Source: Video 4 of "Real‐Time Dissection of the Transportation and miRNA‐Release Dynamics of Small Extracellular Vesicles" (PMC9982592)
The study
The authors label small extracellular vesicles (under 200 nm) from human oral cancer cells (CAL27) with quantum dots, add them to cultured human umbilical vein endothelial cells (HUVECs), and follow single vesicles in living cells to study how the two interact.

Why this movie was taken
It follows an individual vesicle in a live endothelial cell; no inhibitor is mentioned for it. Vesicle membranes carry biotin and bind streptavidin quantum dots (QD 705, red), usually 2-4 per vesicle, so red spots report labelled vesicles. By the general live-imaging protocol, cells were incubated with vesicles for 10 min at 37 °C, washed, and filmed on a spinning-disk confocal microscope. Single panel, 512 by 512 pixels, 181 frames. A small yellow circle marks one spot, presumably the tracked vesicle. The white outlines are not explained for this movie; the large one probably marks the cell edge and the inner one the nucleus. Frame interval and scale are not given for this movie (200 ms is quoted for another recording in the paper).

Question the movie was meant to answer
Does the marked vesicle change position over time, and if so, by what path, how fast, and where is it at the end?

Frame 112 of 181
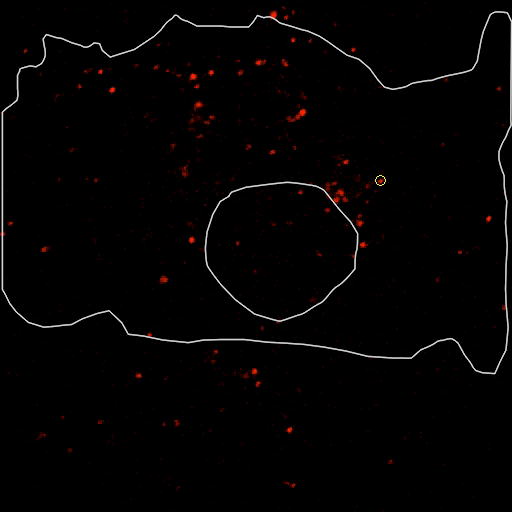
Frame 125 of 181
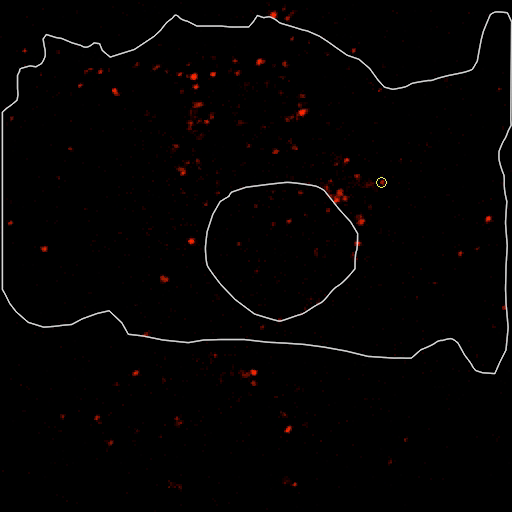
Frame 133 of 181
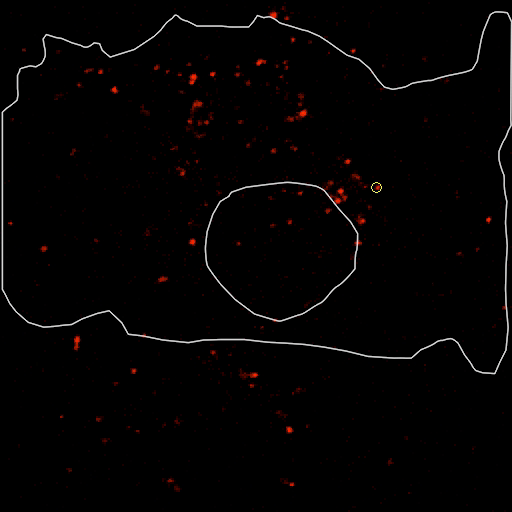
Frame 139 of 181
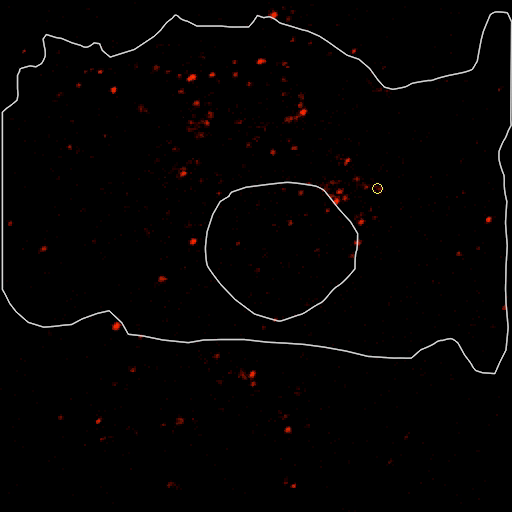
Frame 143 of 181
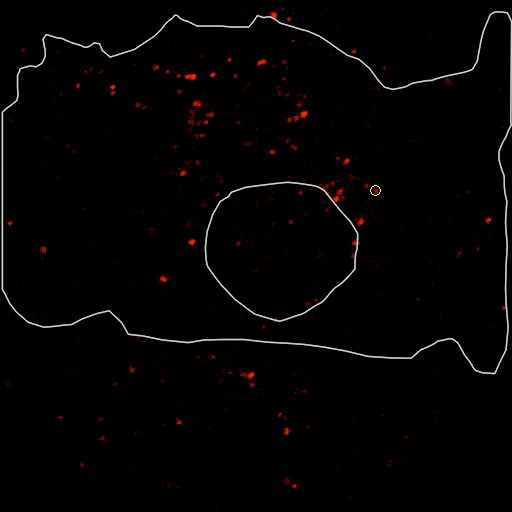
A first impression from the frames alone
A bright vesicle, possibly with a fainter partner, glides slowly inward across the nuclear outline while its nearest neighbour stays fixed. Seen: this vesicle lies just outside the outline until about frame 112, is on it by 119-125, and is clearly inside by 167-181. It moves mostly one way, in small steps, by more than one circle width in total. The bright vesicle just above it along the same margin shows no such shift, so stage drift or whole-cell movement is excluded. From about frame 143 a fainter spot lies directly below it and appears to keep station with it through about 170. Inference: two signals moving together could be carried by one structure, such as an endosome or membrane sheet sliding over or under the nucleus, a local nuclear fold, or the nucleus turning or shifting beneath a fixed drawn outline. The outline is unexplained and never updates, so nuclear entry is not shown. The possible joint movement is the new point beyond the summary.

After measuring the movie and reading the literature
Vesicle shifts to the nuclear edge, without partner
In one cell, one labelled vesicle parked beside the nucleus shifts about 2 micrometres inward late in the movie, but the hand-drawn nuclear outline is displaced, so it ends near the true nuclear edge as last stained, and the faint spot beneath it moves with it only briefly.

What is missing comes first: no late nuclear stain, envelope marker, z-stack or organelle marker exists for this movie, so nuclear entry and the cause of the motion are untested. This is one vesicle in one cell.

Seen: a bright vesicle beside the nucleus of an endothelial cell barely moves for 110 frames, steps inward about 0.9 um at frames 112-121, pauses, and runs again at 157-172, about 2 um in all from frame 112. It moves in two bursts, not a steady glide. It is the only clear crossing among 9 rim spots starting outside the drawn nuclear line; a second moves 2 px and touches the line. Across 68 clean spots, drift is near zero (-0.13, +0.24 px). My earlier drift value included line residues and is withdrawn.

The partner does not hold up as a fixed companion. The faint spot is present long before frame 143. During the main step the vesicle moves 5.9 px and the faint spot 0.1 px. Both move inward at 157-174, then the faint spot returns by 4 px while the vesicle stays. In favour of linkage, their positions correlate at 0.88 over 142-181, matched by 2 of 64 control spots; counting either sign, 8 of 64 match. Over 157-175 r is 0.92, matched by 3 of 59. A lasting shared carrier is contradicted; one brief joint pull is possible.

The crossing is shallower than drawn. Fig. 5b shows this cell, mirrored, with Hoechst. Eleven shared spots register it within 1.3 px rms, and leaving out any one moves the facing stain edge only between x=352.6 and 353.9. The white line lies 3-5 px outside that edge and 6-8 px low. The vesicle ends about 0.4 um inside the stain edge, near the measurement limit. Against my reading, it does travel from outside that edge to slightly inside, and the stain matches an early frame, so small overlap or local nuclear change remains possible. Six spots projected inside the nucleus shift by a median of only 0.6 px, in the other direction, which speaks against whole-nucleus movement.

Best reading (inferred): short directed runs at the nuclear rim, above, below or beside it. The source paper reports slow, intermittent perinuclear motion without tracking this vesicle; endosomes over or within nuclear folds are published with proper markers. Three other movies could not test it. What is left is a caution: in this movie the drawn outlines should not be used to judge nuclear position at micrometre precision.

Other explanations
1. One carrier holding A and P throughout: about 3%. Against: P stationary during A's largest step, x offset changing from 10.6 to 4.4 px, P reversing at the end. Transient coupling at 157-174 only: about 20%, one event; for: both move 4-5 px inward and only 2 of 64 control spots match r over 142-181; against: 3 of 59 match r over 157-175, 7 of 59 by |r|, and step r is weak.
2. Nucleus shifting or turning under a fixed line: about 8%. Against: six interior spots and U show no matching inward shift. Not excluded: a local fold or retraction; those spots may lie above or below the nucleus.
3. Envelope invagination or docking on the envelope: about 8%. For: published for vesicle-carrying late endosomes. Against: no marker; end point only about 0.4 um from the early Hoechst edge.
4. Drift, tracking or masking artefact creating the motion: about 1%.
These are not all exclusive of the best explanation (transient coupling can coexist with it).

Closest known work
Nearest: PMC9982592 (source, opened): slow confined, intermittent perinuclear motion of these vesicles. New beyond it: only that one untracked vesicle makes two runs to the nuclear rim, and that the drawn line is displaced from the stain.
PMC4579783 (opened): endosomes on the top or bottom of the nucleus, largely static, at least threefold slower than cytoplasmic ones, making contacts and fusing. Same: vesicles projecting over the nucleus. Differs: toxin cargo, lamin marker, 3D imaging.
PMC5362417 (opened): vesicle cargo in late endosomes within nuclear-envelope invaginations, with live images; about 0.3 per cell. Differs: envelope and Rab7 markers.
PMC8363911 (opened): live movement of Rab7 endosomes in nuclear-envelope invaginations. Differs: ER/envelope and Rab7 labels.
PMC6362069 (opened): quantum-dot virus particles, slow-fast-slow motion near the microtubule organizing centre. Differs: virus.
PMC4930482 (abstract only): relatively immobile perinuclear vesicle cloud.

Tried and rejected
Repeated frames as false pauses (30 removed). First drift estimate and some supposed static nuclear spots, e.g. (205,236), were line residues; discarded and replaced with clean spots. First 81-spot correlation null replaced by the clean null for the same reason; conclusion weakened slightly, since one-sided matches for 142-181 are 2 of 64. Line-masking bias (masked fits; kymograph agrees). Whole-nucleus movement (six interior spots). A check gave no output and is not used.

